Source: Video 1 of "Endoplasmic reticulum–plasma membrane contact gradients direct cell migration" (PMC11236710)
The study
The authors film human retinal pigment epithelial cells (RPE-1) migrating on 20-µm-wide fibronectin stripes on glass, with a reporter for places where the ER lies close to the PM, and test what these contacts do in migration.

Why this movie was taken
It is part of the basic description of ER–PM contacts in a migrating cell; no drug or knockdown is mentioned. The cell stably expresses MAPPER–mVenus (cyan; ER-anchored reporter that binds the PM where the two are less than about 25 nm apart), mTurquoise–CAAX (yellow; PM) and iRFP–SEC61β (magenta; ER). Five panels, left to right: MAPPER alone; CAAX with MAPPER; SEC61β with MAPPER; MAPPER/CAAX ratio; MAPPER/SEC61β ratio. The ratio panels are colour-coded, with no colour bar in the frames. Spinning-disk confocal, focused at the bottom of the cell; one frame every 2 min, printed clock 0 to 52 min (caption says 50 min). Scale bar 10 µm.

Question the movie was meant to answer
How are ER–PM contacts distributed in a cell migrating on a stripe, relative to the PM and ER markers, and does this distribution change over time?

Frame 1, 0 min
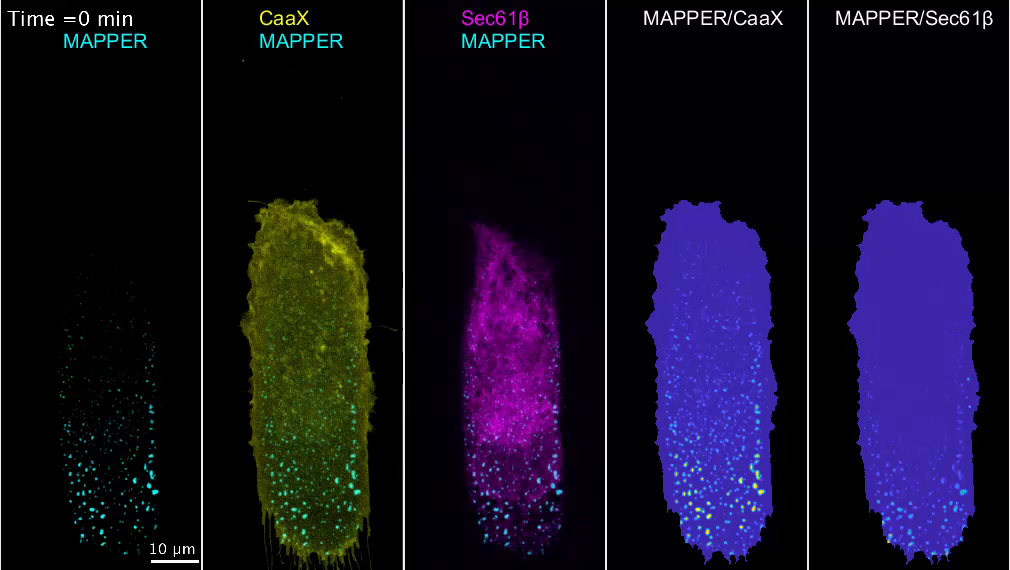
This RPE-1 cell crawls along a fibronectin stripe, and its polarity is already clear. A ruffle in the CAAX-labelled PM marks the probable front, and thin membrane strands at the opposite end look like retraction fibres left on the matrix as the rear pulls in; movement itself cannot be judged from one frame. In migrating cells generally, actin polymerization pushes the front forward while adhesion turnover and actomyosin contraction bring up the rear. The ER extends through the cytoplasm and, in other work, is tethered to the PM by proteins such as E-Syts and by VAP partners, forming contacts that exchange lipids, support calcium entry and bring ER enzymes to PM substrates.

MAPPER reports these contacts, and they are strongly polarized. Large, bright puncta fill the rear, shrink and dim through the cell body, and disappear before the leading margin. The CAAX ratio keeps this gradient, so PM signal does not explain it. SEC61β is densest in the cell body and extends well forward, yet is sparse among the largest rear contacts; bulk ER abundance therefore does not explain it either. At the extreme front, however, little ER is present to make contacts. The movie will test whether this gradient persists as the cell moves.

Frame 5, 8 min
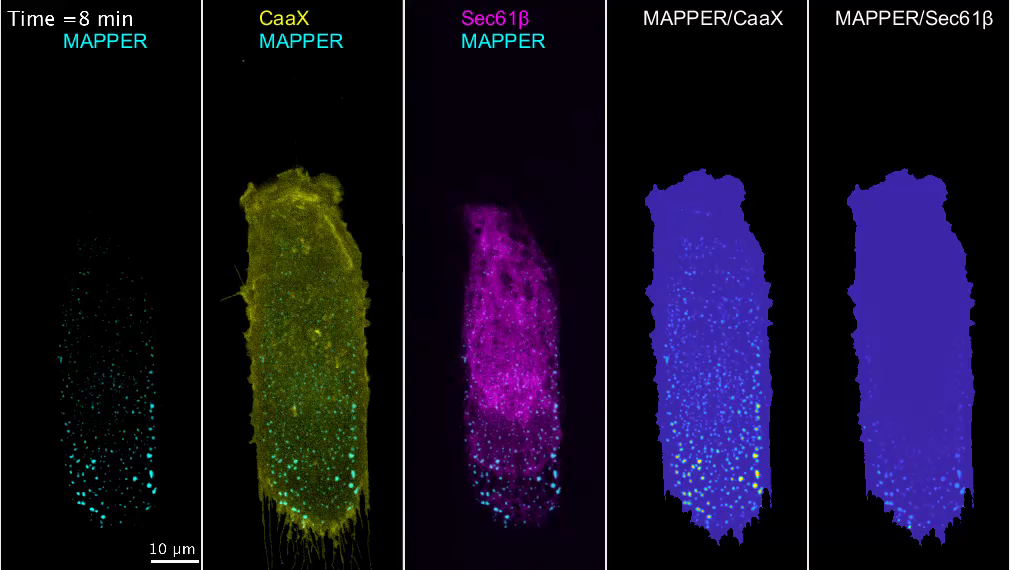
The cell is now clearly migrating, which confirms the ruffling end as the front. The leading edge gains roughly 6 µm in 8 min, first as a lobe on one side that then broadens, while the rear body follows by about 4 µm and leaves longer retraction fibres. The dense SEC61β-labelled ER moves forward with the body, and its tip advances about 4 µm.

The contact gradient persists through this movement. The new leading membrane lacks detectable MAPPER puncta, as does a side protrusion that spreads and withdraws within minutes. Behind it, small puncta become more numerous in the front half and reach farther forward, so contacts are probably being established as the ER follows the advancing PM. Many individual puncta, including large rear clusters, stay nearly fixed relative to the stripe and can be followed frame to frame, so they drift rearward within the moving cell. Of those followed, most that change 12–20 µm ahead of the rear edge gain CAAX ratio, whereas most within 6 µm of it lose ratio, and the rearmost are lost as the edge passes. Contacts therefore seem to enlarge as the cell moves over them and disassemble at the rear, although MAPPER recruitment to an existing contact could also raise the signal.

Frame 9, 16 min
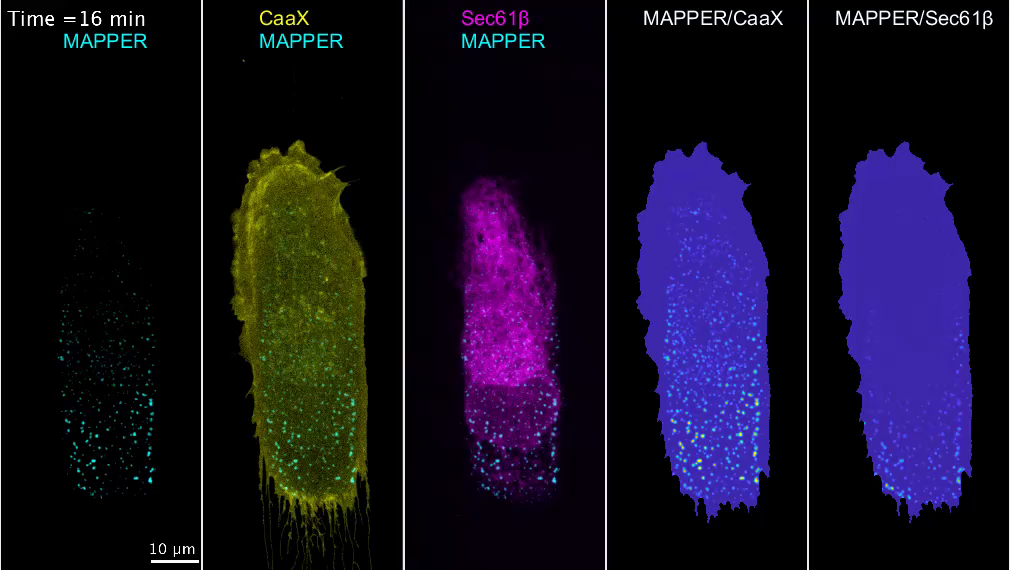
The cell advances by coordinated protrusion and retraction: front and rear each gain about 5 µm, so the rear, which had lagged, now nearly keeps pace. The leading edge narrows while a ruffling lamella spreads along one front flank. SEC61β-labelled ER moves forward with the body but stays out of this new membrane, which also lacks MAPPER puncta; contact formation probably waits for ER to arrive.

Contacts continue to stand still while the cell passes: a bright cluster at each flank stays almost fixed on the stripe for 8 min, thus drifting rearward within the moving cell. The foremost faint puncta also hold position while the edge moves away. The number of high-ratio puncta barely changes overall, because gains and losses occur in different places. Nearly all followed puncta that change 12–20 µm ahead of the rear edge rise in CAAX ratio, whereas those that change within 6 µm of it all fall before disappearing. This supports growth in place followed by shrinkage, although merging could contribute to the rise. The SEC61β-ratio gradient shifts forward with the dense ER's rear boundary, so thinning ER also contributes to that ratio.

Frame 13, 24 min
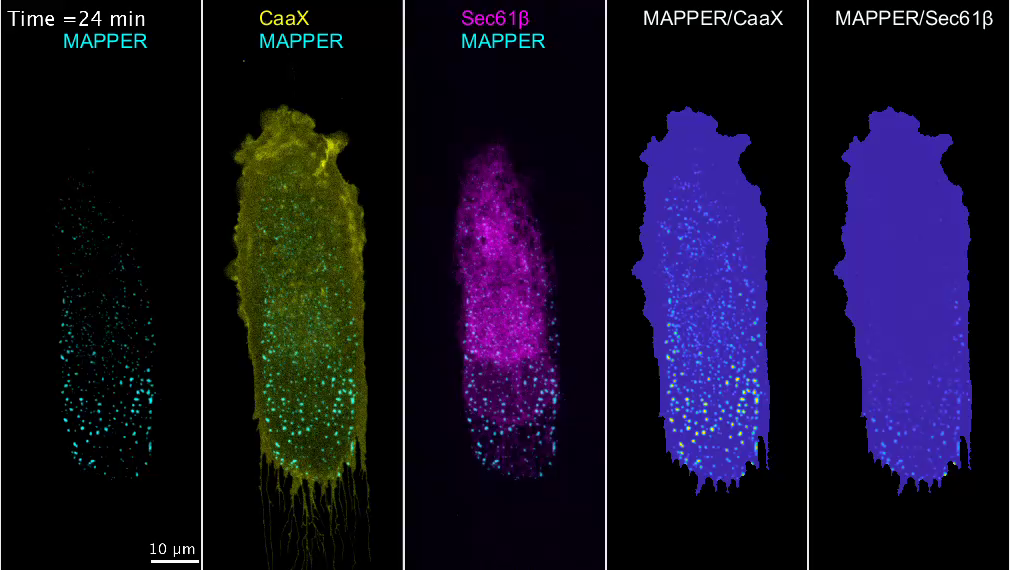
The cell keeps crawling and now lengthens slightly: the front gains about 7 µm, with its largest step in the last 2 min, while the rear retracts about 5 µm. The leading edge first extends a narrow point, then broadens it into a lobe, and ruffling shifts from one flank to the other, as expected of shifting actin-driven protrusion.

The SEC61β-labelled ER tip keeps pace with the front, and new small MAPPER puncta fill in behind it. Clear puncta still begin several micrometres behind the ER tip, so ER arrival alone seems insufficient; contacts probably need time to assemble, or the front disfavours them.

Growth in place gains support. One punctum on a flank stays fixed on the stripe while its CAAX ratio rises within minutes, and the bright cluster on the opposite flank has not moved either. High-ratio puncta become more numerous as the rear approaches, while the rearmost are lost. The gradient therefore travels with the cell although many contacts do not.

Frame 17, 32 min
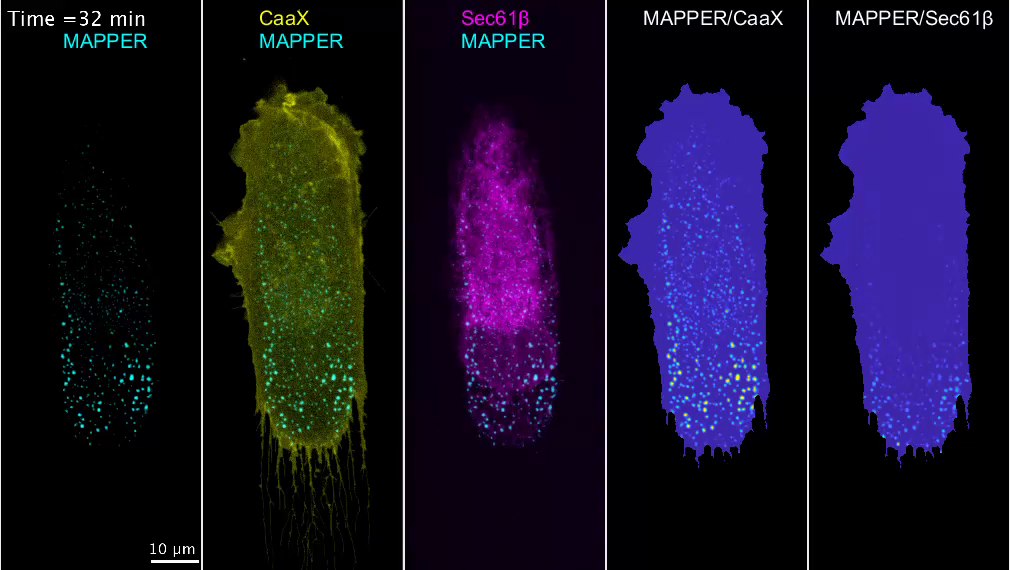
Retraction now slightly outpaces protrusion: the rear gains about 6 µm and the front about 5 µm, so the cell shortens a little, as expected when rear adhesions release and contraction catches up. The front broadens into a blunt lamella. From one flank the cell also extends a thin, filopodium-like spike that widens within 4 min into a ruffling side lobe, probably through local branched actin assembly. This new PM lacks detectable MAPPER puncta and ER.

The SEC61β-labelled ER tip advances steadily by about 6 µm and so closes slightly on the leading edge. Clear puncta advance less and trail farther behind it, strengthening the view that ER arrival alone is not enough, or that assembly lags.

The bright flank cluster still holds its place on the stripe, and most followed puncta that change 12–20 µm ahead of the rear edge gain CAAX ratio. Every followed punctum that changes within 6 µm of the edge dims instead, before the edge reaches it. Contacts therefore probably shrink before final loss rather than growing until the edge arrives. Bleaching of MAPPER does not explain this, because stationary puncta farther forward brighten over the same minutes.

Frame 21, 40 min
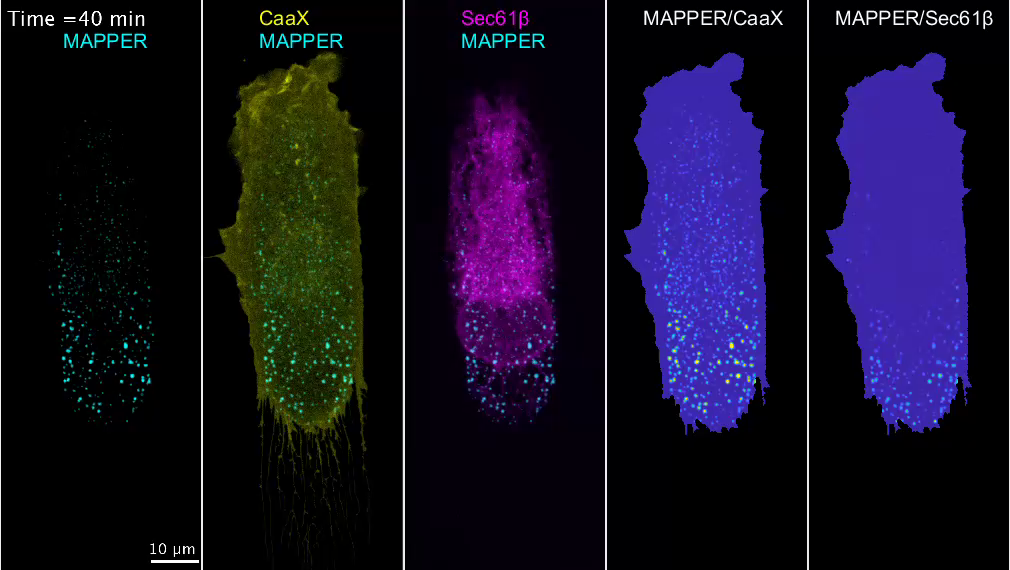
The front again outpaces the rear, gaining about 6 µm to about 4–5 µm, so the cell lengthens slightly. Protrusion concentrates at one corner, where a point appears by 36 min and widens into a lobe, while the side lobe persists on the stripe without detectable ER or MAPPER puncta.

The SEC61β-labelled ER tip keeps advancing, by about 4.5 µm, but falls a little farther behind the faster edge. Faint puncta meanwhile appear farther forward and close part of the gap to it even though the ER has not stopped, which favours delayed contact assembly over a front that simply forbids contacts. The rounded, dimmer SEC61β zone behind the dense ER also moves forward; it may mark the nucleus above the focal plane.

One flank punctum stays fixed on the stripe as its CAAX ratio rises, whereas an older bright one behind it fades before the rear arrives. Contacts therefore probably enlarge, shrink and disappear in sequence, keeping the gradient cell-centred.

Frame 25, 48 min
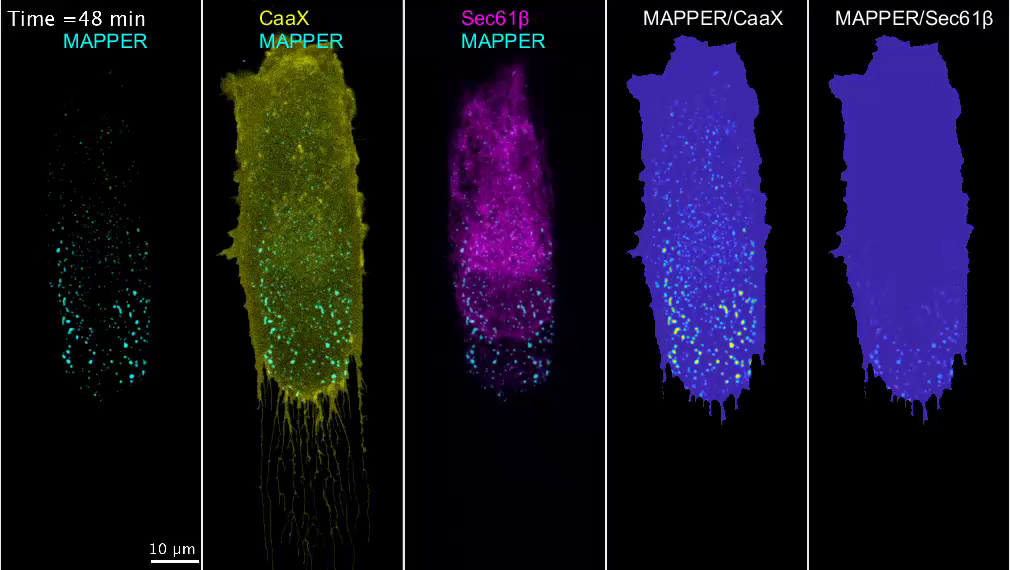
The rear now retracts faster than the front protrudes, gaining about 6 µm to 3–4 µm, so the cell shortens again. The side lobe collapses into a spike and nearly withdraws without acquiring detectable contacts, while protrusion at the front shifts to the opposite corner.

The SEC61β-labelled ER tip surges by about 3 µm between 42 and 44 min although the leading edge barely moves, so ER advance is not simply locked to protrusion; microtubule-based pulling is one possible driver. One or two faint MAPPER puncta come close to this tip only by 48 min, while most still begin about 10 µm behind it, further supporting delayed assembly.

Rear contacts again hold their places on the stripe as the trailing edge approaches, and a punctum farther forward on one flank gains CAAX ratio without moving. High-ratio puncta become fewer until 46 min and then more numerous at 48 min; such a jump between two frames is too brief to call a trend. By 48 min several contacts look elongated, as neighbouring puncta lengthen into each other or merge. Their SEC61β ratio falls meanwhile, so the rise is not matched relative to local ER signal. The rearmost puncta disappear, keeping the gradient cell-centred.

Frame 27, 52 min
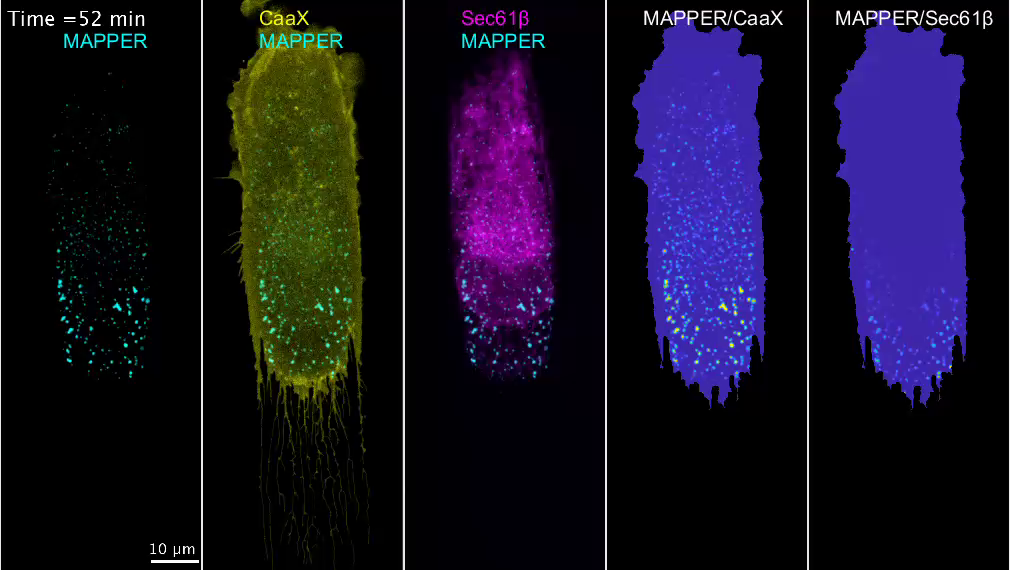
The cell ends the movie still crawling, its front gaining roughly 5 µm and its rear about 3 µm, so it lengthens slightly. Protrusion spreads across the blunt front and into ruffles at its corners, while the old side lobe shrinks to thin filaments. A separate CAAX-labelled membrane enters from ahead at 50 min and by 52 min lies beside or against the cell's foremost lobe; it is probably a neighbouring cell, and its effect on this one cannot yet be judged.

The SEC61β-labelled ER tip advances only about 2 µm. The foremost MAPPER punctum stays fixed on the stripe as the edge moves away, so the contact-free leading zone reopens; contacts seem to extend in steps behind protrusion.

Toward the rear, an irregular cluster holds its place but gains area and CAAX ratio as neighbouring puncta run together, supporting growth or merging in place, whereas another flank punctum dims without moving. The rearmost puncta again disappear.

Over roughly 35–40 µm of travel, about half a cell length, contacts thus remain rear-enriched although many are stationary on the substrate. Neither PM nor ER signal alone accounts for this. Many single contacts could be followed from mid-cell to the rear edge, but none from the leading zone to the rear, and what sets the gradient remains untested.

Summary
This RPE-1 cell migrates by coupling protrusion of its front to retraction of its rear. Its ER follows, and contacts between ER and PM are continually renewed. From 0 to 52 min both ends move roughly 35–40 µm, about half a cell length. The front advances through shifting lobes and ruffles, probably actin-driven, while the rear leaves lengthening retraction fibres. Membrane of a probable neighbouring cell reaches the front at 50–52 min.

SEC61β-labelled ER keeps pace overall but advances unevenly, with roughly 3 µm steps at 18–20 and 42–44 min. Small MAPPER puncta appear behind its tip, usually after a delay, so new leading membrane starts without detectable contacts. Many contacts stay fixed on the stripe while the cell passes over them: 37 could be followed from more than 20 µm ahead of the rear edge to within 5 µm of it, shifting only about 1 µm. Throughout the movie, contacts gain CAAX ratio in place as the rear nears, typically peak about 10 µm ahead of it, then mostly dim and disappear. This turnover probably keeps the gradient centred on the moving cell. In other work, such contacts support lipid exchange and calcium entry; their function is not tested here.

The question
ER–PM contacts are graded from front to rear: none are detectable at the leading margin, small ones lie in the front half, and large, bright ones lie at the rear. The CAAX ratio keeps this gradient, so PM signal does not explain it. The SEC61β ratio also rises rearward, although thinning ER contributes to that rise. The gradient persists at 0, 16, 32, 40 and 52 min. Small puncta reach farther forward after the start, and the number of high-ratio rear puncta fluctuates, highest around 20–30 min, without a lasting loss of polarity.

The movie answers clearly for distribution and persistence in this cell, and shows how the gradient is renewed: contacts stand still, while growth and loss depend on their distance from the rear. It shows one cell, and the cause is untested. MAPPER could itself modify contacts; in HEK-293T cells MAPPER-L expression produced elongated ER cisternae at the PM [PMC8995094].

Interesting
First, many contacts stay still on the stripe while the cell moves, and grow there. They may be anchored near adhesions or cortical actin. In migrating Caco-2 cells, ventral MAPPER foci stay immobile relative to the substrate, and VAPA anchors them to focal adhesions, where they mostly arrive shortly before disassembly [PMC10917420]. I am confident the contacts here are stationary, but anchoring is a guess. Imaging MAPPER with paxillin and F-actin by TIRF, then releasing adhesions acutely, would test it; photoconverting MAPPER would separate recruitment from merging.

Second, clear puncta begin roughly 10 µm or more behind the ER tip, which at this cell's speed means a delay of about 15 min. Faint ones close part of that gap at 32–40 min although the ER keeps advancing. Assembly may be slow, or the front may disfavour contacts. I am moderately sure of the lag, since faint contacts could escape detection. Imaging endogenous E-Syt or a dimerization-based contact reporter, while pausing protrusion, would distinguish these.

Third, the largest contacts lie mainly beneath and behind the rounded, dim SEC61β zone, probably the nucleus, rather than under dense ER. Nuclear position or ER form might influence contact size. This is only a correlation; labelling the nucleus and displacing it by disrupting LINC complexes would test it.

